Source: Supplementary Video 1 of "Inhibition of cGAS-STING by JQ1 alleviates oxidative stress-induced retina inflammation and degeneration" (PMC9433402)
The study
The authors study the cGAS-STING pathway, which senses DNA in the cytosol, in oxidative damage of the mouse retina and in cultured retinal cells, and test JQ1, an inhibitor of the chromatin protein BRD4.

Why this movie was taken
It follows DNA put into living cells together with an autophagy marker, with or without JQ1. The cells are ARPE-19 (human retinal pigment epithelium line) stably expressing GFP-LC3 (green; LC3 marks autophagosomes, which appear as puncta), transfected with Cy3-labelled double-stranded DNA (red). Rows, top to bottom: DMSO (control), JQ1 1 µM, JQ1 10 µM. Columns, left to right: GFP-LC3, Cy3-dsDNA, merge over a transmitted-light image. Drug or DMSO was added 6 h after transfection; according to the supplement, recording started 2 h after JQ1 addition, with 10 min between frames. The printed clock runs from 00:00 to 15:10 hr, although the supplement says recording lasted 24 h. Widefield automated microscope; scale not given.

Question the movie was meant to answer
How do the Cy3-DNA and the GFP-LC3 signal behave over time in each condition, and does JQ1 make a difference?

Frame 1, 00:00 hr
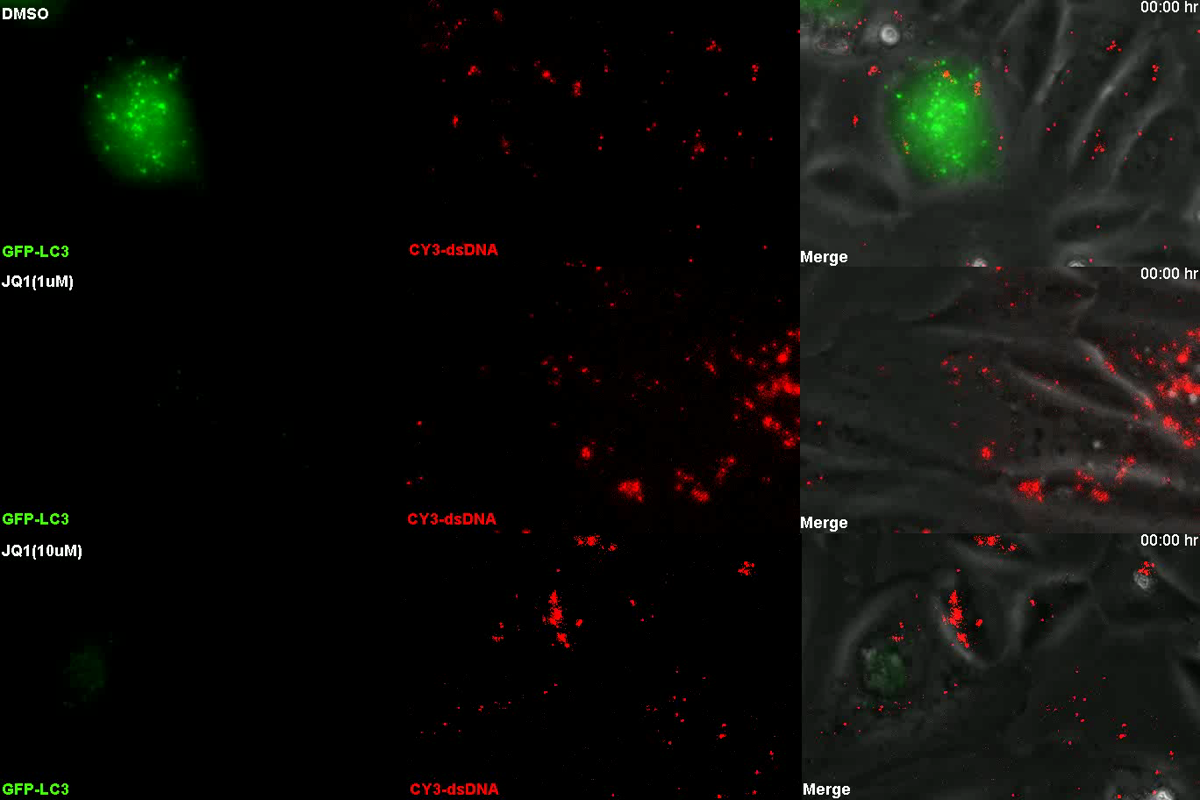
These retinal pigment epithelial cells have taken up foreign DNA and must contain or destroy it. Transfected DNA normally enters in endosomes, and some escapes into the cytosol, where cGAS binds it and makes cGAMP to activate STING, an inflammatory alarm. Autophagy can limit that alarm: lipidated LC3 coats forming autophagosomes, which engulf cargo and deliver it to lysosomes for degradation. In other cells, BRD4 represses autophagy and lysosomal genes, so JQ1 might speed DNA clearance; the movie can test that.

About 8 h after transfection and 2 h into treatment, the DNA is still present in every condition, as discrete Cy3 spots and larger clumps, probably lipid–DNA complexes. Widefield images cannot tell whether each spot is in an endosome, free in the cytosol or stuck to the cell surface. The prominent DMSO cell already holds many LC3 puncta over a diffuse GFP-LC3 pool, consistent with autophagosomes, though strong expression can also cause aggregates. A few DNA spots overlap this cell, which does not prove capture. GFP-LC3 is barely detectable at 1 µM JQ1 and faint in one cell at 10 µM, while the 1 µM field carries the heaviest DNA load. These unequal starting points mean each field is best compared with itself over time.

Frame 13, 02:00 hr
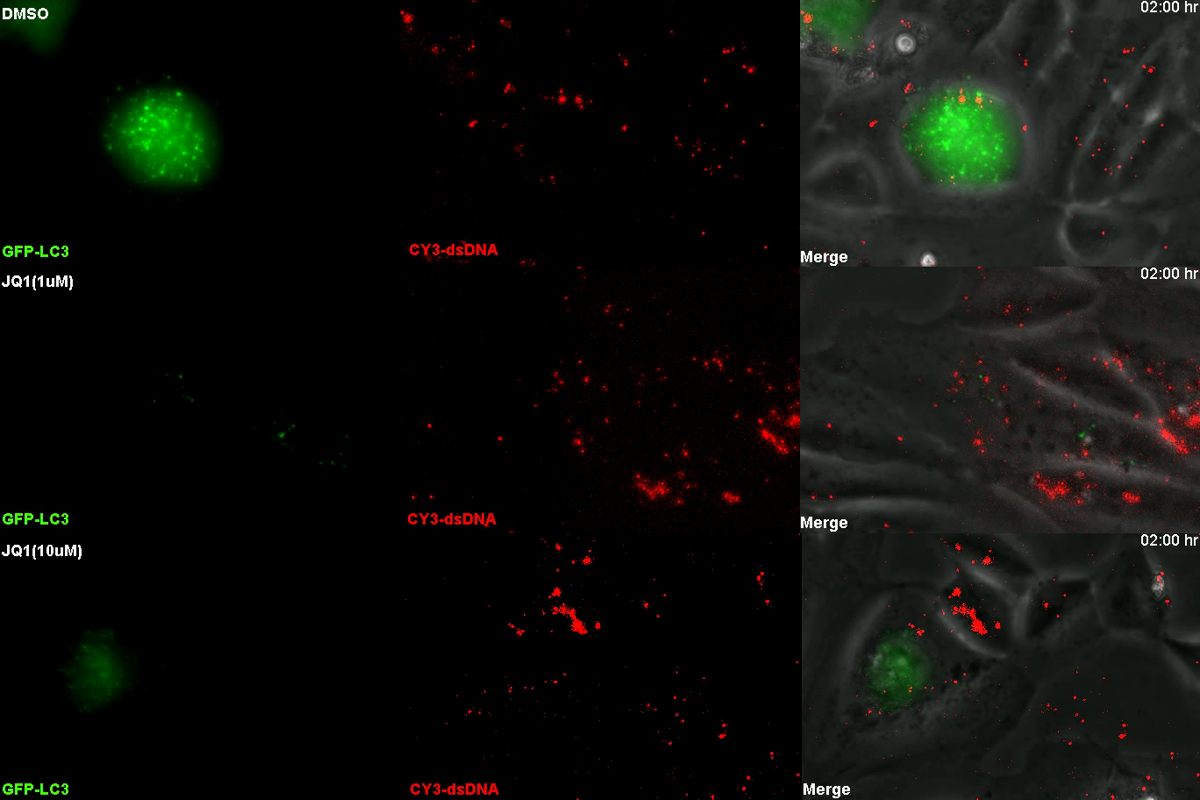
Autophagosome-like structures become easier to see at 1 µM JQ1. Faint GFP-LC3 puncta brighten from about 00:40, and by 02:00 a small group sits beside a phase-bright vesicle among vacuoles. LC3 is probably being recruited to membranes there, but most of these puncta lie apart from the Cy3-DNA, so they do not show DNA capture. Lysosomes or damaged endosomes could also carry LC3.

At 10 µM the labelled cell gradually brightens, mainly in its diffuse pool. That suggests more GFP-LC3 protein, through synthesis or slower turnover, rather than clearly more autophagosomes.

The DMSO cell contracts and rounds up, keeping its puncta; the extra thickness concentrates its fluorescence, so its brightness cannot be read as induced autophagy. DNA spots at its edge still overlap it.

DNA persists in every condition. The large clumps at 1 µM look smaller and more scattered, which could reflect dispersal, early loss or a focus change, while the main 10 µM clump is rearranged but remains.

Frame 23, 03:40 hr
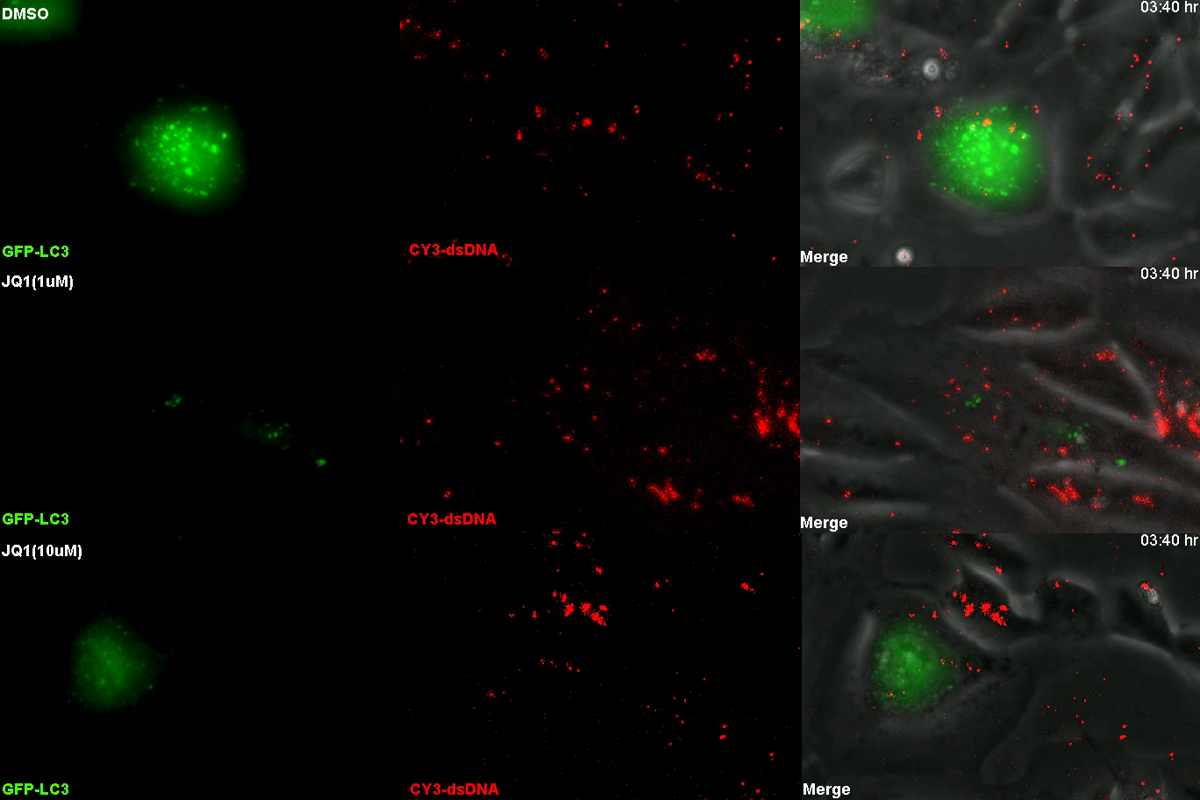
At 1 µM JQ1, the cell gathers LC3 within groups of puncta that were already in place. One outlying group of dim puncta condenses into a compact focus by about 02:40, which persists to 03:40; the opposite outlying group draws together, while the middle group keeps many separate puncta. From about 02:20 a faint diffuse GFP-LC3 pool also appears beside the middle group, so the cell may be gaining reporter as well as rearranging vesicles. Such gathering is what autophagosomes do in other cells when dynein carries them inward to meet and fuse with lysosomes, but aggregation or LC3 on damaged endosomes would look similar. These groups lie mostly apart from the DNA, and the large Cy3 clumps remain, so LC3 gathering has not yet meant clearance.

The 10 µM cell's summed GFP-LC3 roughly doubles, still mainly in its diffuse pool, with a few puncta near its edge. The neighbouring DNA clump breaks into separate pieces, which shows rearrangement rather than degradation.

The DMSO cell stays rounded and rich in puncta. Its overlapping DNA spots move with it as it shifts, so they are probably attached to or inside it; LC3 capture remains unproven. No JQ1-specific DNA loss is evident.

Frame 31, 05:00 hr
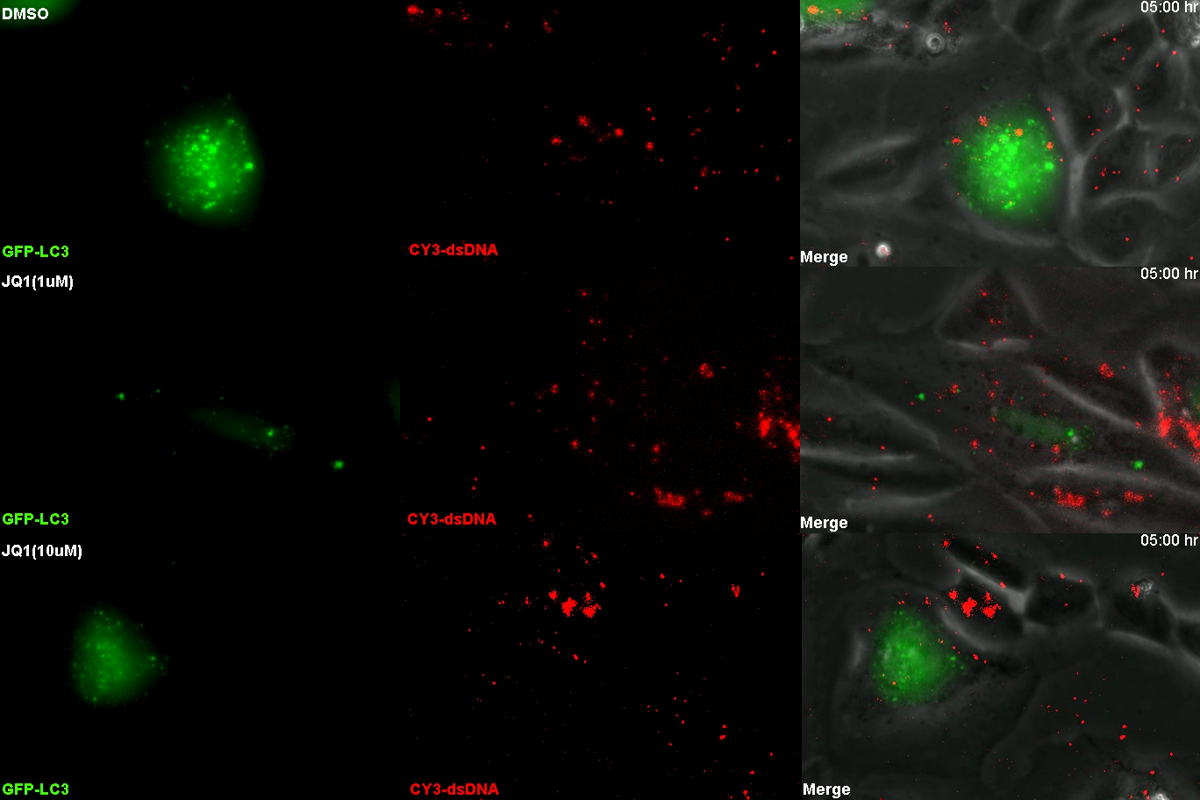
At 1 µM JQ1, the cell keeps remodelling its LC3 structures, and some now meet DNA. One loose group of puncta draws together and then splits by about 04:10. One punctum stays over or at the edge of a Cy3-DNA cluster from about 04:00 to 05:00, which could be early recruitment of LC3 to a DNA-bearing vesicle or simply crowding in projection. The brighter focus crosses a small Cy3 spot around 04:30, then travels away from the other groups without bright DNA. Autophagosome fusion or clustering could produce such a focus, but its outward path gives no support to the inward gathering I suggested earlier. Around the middle group the diffuse pool grows and elongates, perhaps partly nuclear because free GFP-LC3 often enters the nucleus. From about 04:10 a second cell, beside the heavy DNA deposit, also gains faint GFP-LC3. More synthesis or slower turnover could explain both pools; neither measures autophagic flux.

At 10 µM, the labelled cell brightens by roughly 40% and its edge puncta become clearer. The neighbouring DNA pieces draw into fewer compact masses, so their earlier separation was not lasting dispersal.

The DMSO cell drifts with its DNA spots still attached or inside. Large DNA deposits persist under both JQ1 doses, with no clear sign of JQ1-specific clearance.

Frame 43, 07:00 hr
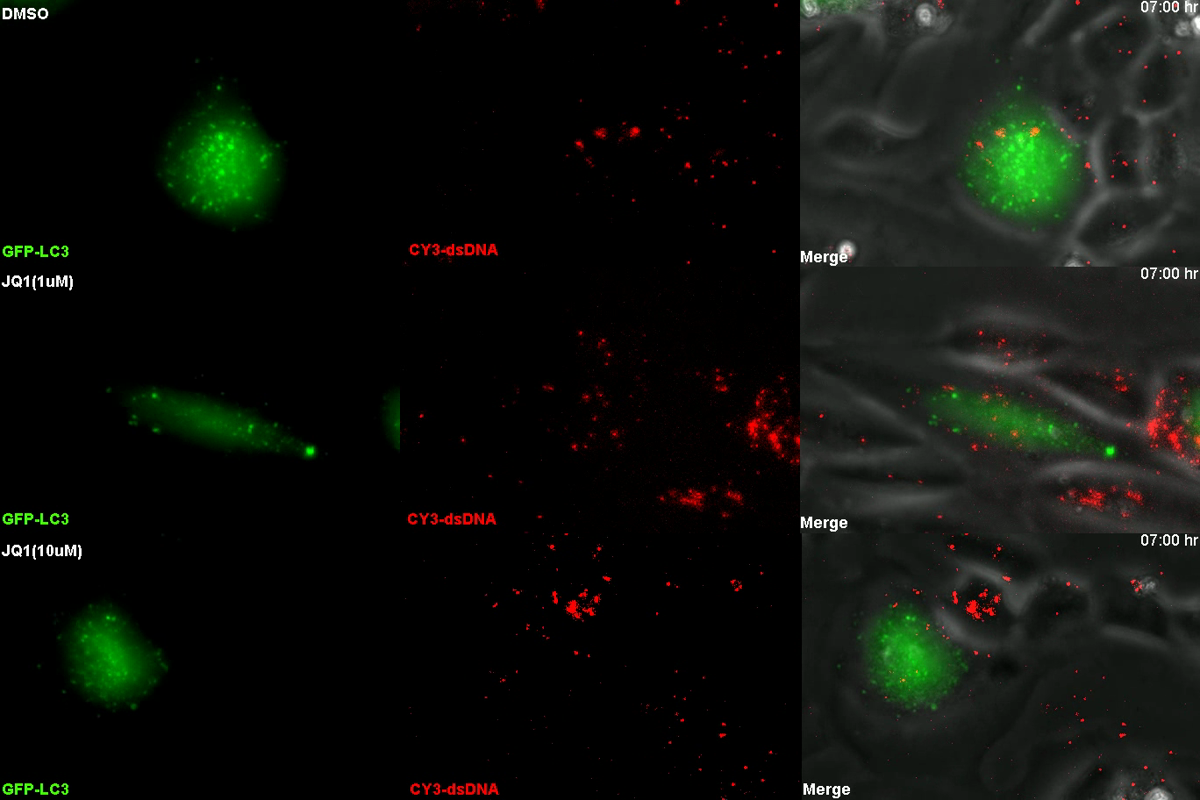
At 1 µM JQ1, one cell steadily fills with GFP-LC3, showing that the separate groups of puncta probably all belonged to it. Its summed fluorescence rises about fivefold as the diffuse pool spreads along a spindle-shaped body with the bright focus at one tapered tip, so my earlier idea of a partly nuclear pool now looks less likely than cytoplasm filling with reporter. The other groups loosen into smaller puncta along the body. More synthesis or slower turnover could supply the reporter; it need not mean more autophagic flux.

LC3 meets DNA in both conditions without holding it. At 1 µM, a small LC3 punctum sits on a Cy3 cluster near the cell's edge from about 05:40 to 06:20, brightens, then moves off by 06:30. In DMSO, a DNA spot meets an LC3 focus at the cell edge around 06:00 and separates by 06:40. Both look like passing contact rather than lasting capture, whether or not JQ1 is present. Three larger clumps stay with the DMSO cell, and the brightest 1 µM focus carries no obvious DNA.

The 10 µM cell brightens by about a third with clearer puncta, while its neighbouring DNA breaks up again. Large deposits persist at both doses, without clear JQ1-driven clearance.

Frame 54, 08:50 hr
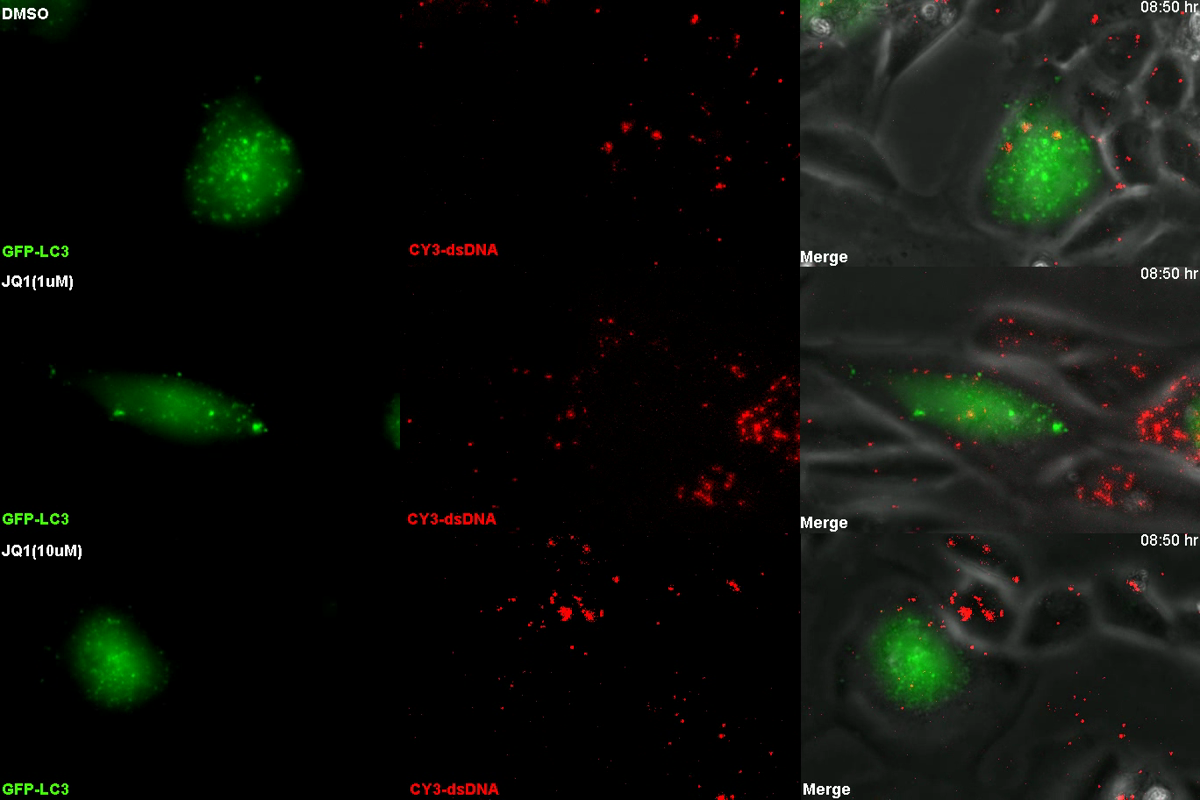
At 1 µM JQ1, the labelled cell keeps accumulating GFP-LC3 as it shortens and shifts. Its fluorescence summed over the whole cell rises more than 1.5-fold, which a thicker body alone would not produce in a widefield image, so the cell probably holds more reporter. The tip focus is carried back with the retracting end and gains small neighbouring puncta, while another LC3 focus becomes distinct toward the opposite end. Autophagosome clustering could explain these foci, but so could aggregates. From about 08:00, a few Cy3 spots overlap the cell's middle more clearly; without matching LC3 puncta or depth information, that is not capture. Nearby heavy DNA deposits loosen into separate spots, probably by spreading within reshaping cells, with little change in their summed Cy3.

At 10 µM, the cell's peripheral puncta become less distinct while its diffuse pool persists. LC3 vesicle turnover or a focus shift could cause this, so the earlier clearer puncta were not a sustained rise. Its neighbour's DNA gathers into dense masses again.

The DMSO cell begins to dim after about 08:00, mainly in its diffuse pool. Its reporter may be turning over faster than it is made, although a smaller, brief dip at 10 µM means imaging contributes. Its puncta remain abundant, and its three DNA clumps drift with it, again favouring attachment or uptake.

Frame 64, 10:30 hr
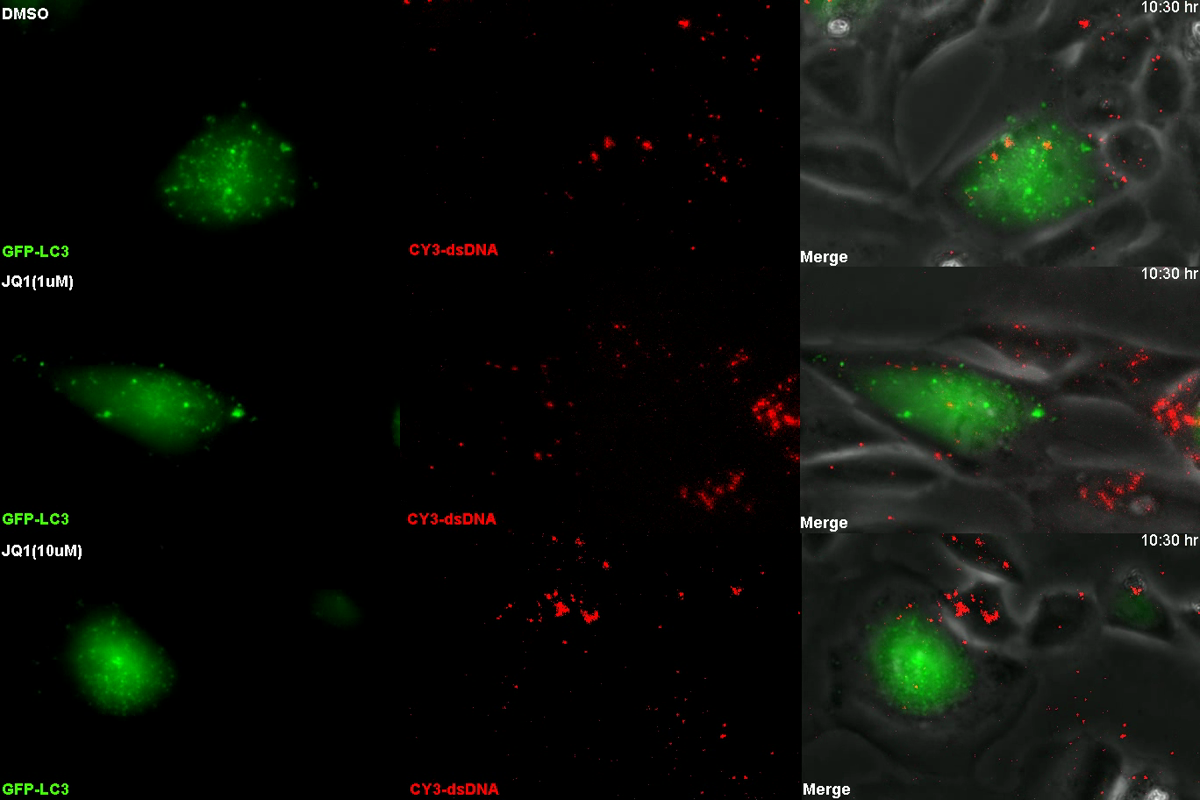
Cells keep accumulating GFP-LC3 at both JQ1 doses while the DMSO cell loses it. The 1 µM cell broadens from a spindle into a teardrop, and its summed fluorescence rises by roughly a quarter from about 09:00. That sum is little affected by thickness in widefield, so more reporter is the likelier cause. Its two main foci persist and small puncta become more numerous along its body and margins. This fits more LC3-coated vesicles, but the brighter reporter could also reveal existing ones. A few Cy3 spots still overlap its middle, with no lasting match to a focus.

At 10 µM, a second cell that was almost dark gains a faint, diffuse GFP-LC3 pool, detectable from about 09:00 and clearest by 10:30. It shows only one or two faint spots, so reporter expression or slower turnover explains the change better than widespread autophagosome formation. JQ1 may affect the transgene itself, but two cells cannot establish this.

The DMSO cell spreads to one side, and by 10:30 its summed GFP-LC3 is about 30% below its 07:30 level. Its puncta stay numerous and stand out at its margins, probably because cytoplasm thins there and the diffuse pool is shrinking. Bleaching, turnover or reduced synthesis could cause that loss. Its three DNA clumps travel with it. Large DNA deposits remain at both JQ1 doses.

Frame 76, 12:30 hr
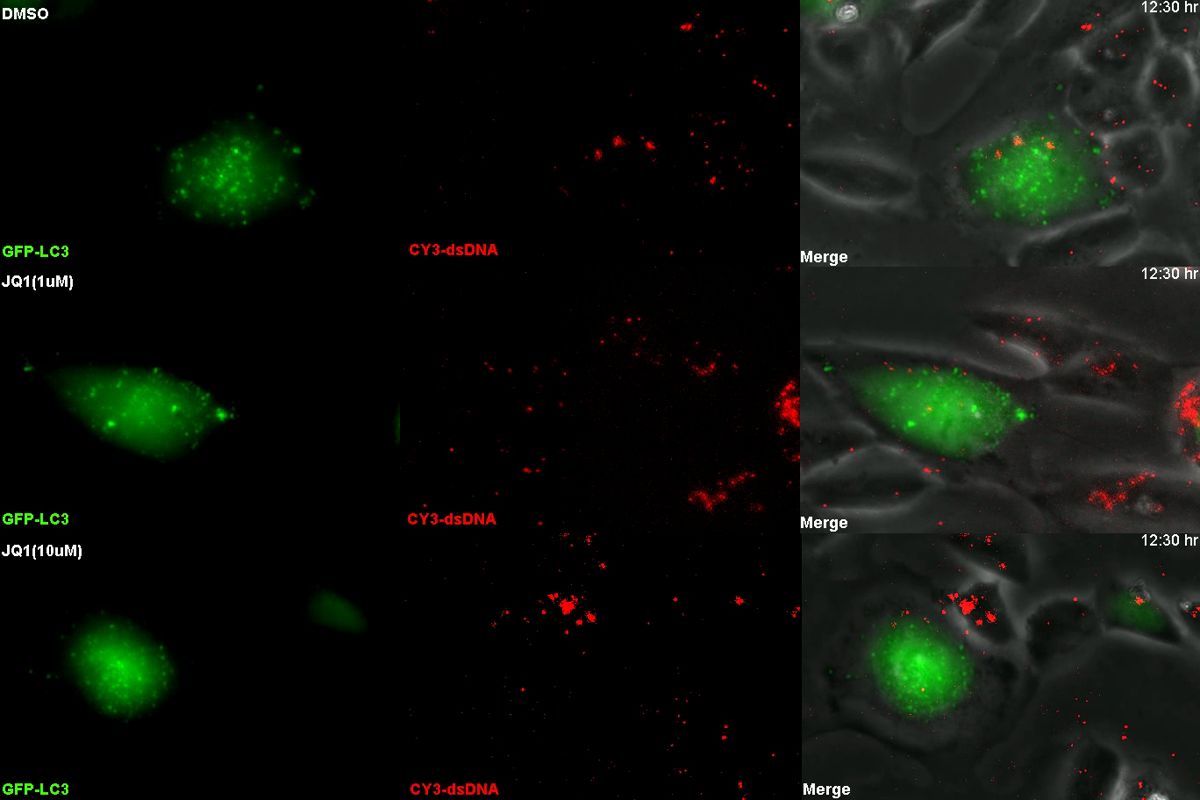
In DMSO, LC3 now settles on transfected DNA for longer than any earlier contact. From about 10:40 to 12:20, LC3 puncta lie over one of the cell's three DNA clumps and move with it, making GFP-LC3 there about 1.5 times brighter than its surroundings; the excess weakens by 12:30. The clump's Cy3 stays nearly constant, so dye bleed-through cannot explain the rise. In HeLa cells, STING-driven LC3 vesicles enclose Cy3-DNA (PMC9417302); this could be such an attempt or LC3 on a damaged endosome, but overlap in projection does not prove enclosure. It happens without JQ1, and the DNA is not lost. The cell's diffuse pool dims slightly.

At 1 µM, the cell's LC3 pool grows by about a fifth, but its count of small puncta levels off, so reporter is accumulating without a matching rise in vesicles. The two main foci persist. The heaviest DNA deposit shifts partly out of view. Another, still in view, draws together but has lost roughly 40% of its summed Cy3 since about 02:00. Scattered spots at 10 µM fade similarly, so bleaching, dispersal or degradation could contribute, and no GFP-LC3 is visible in that deposit's host.

At 10 µM, the second cell more than doubles in brightness and elongates, with only one or two faint puncta. The main cell's peripheral puncta become clearer again, while the neighbour's DNA compacts but persists.

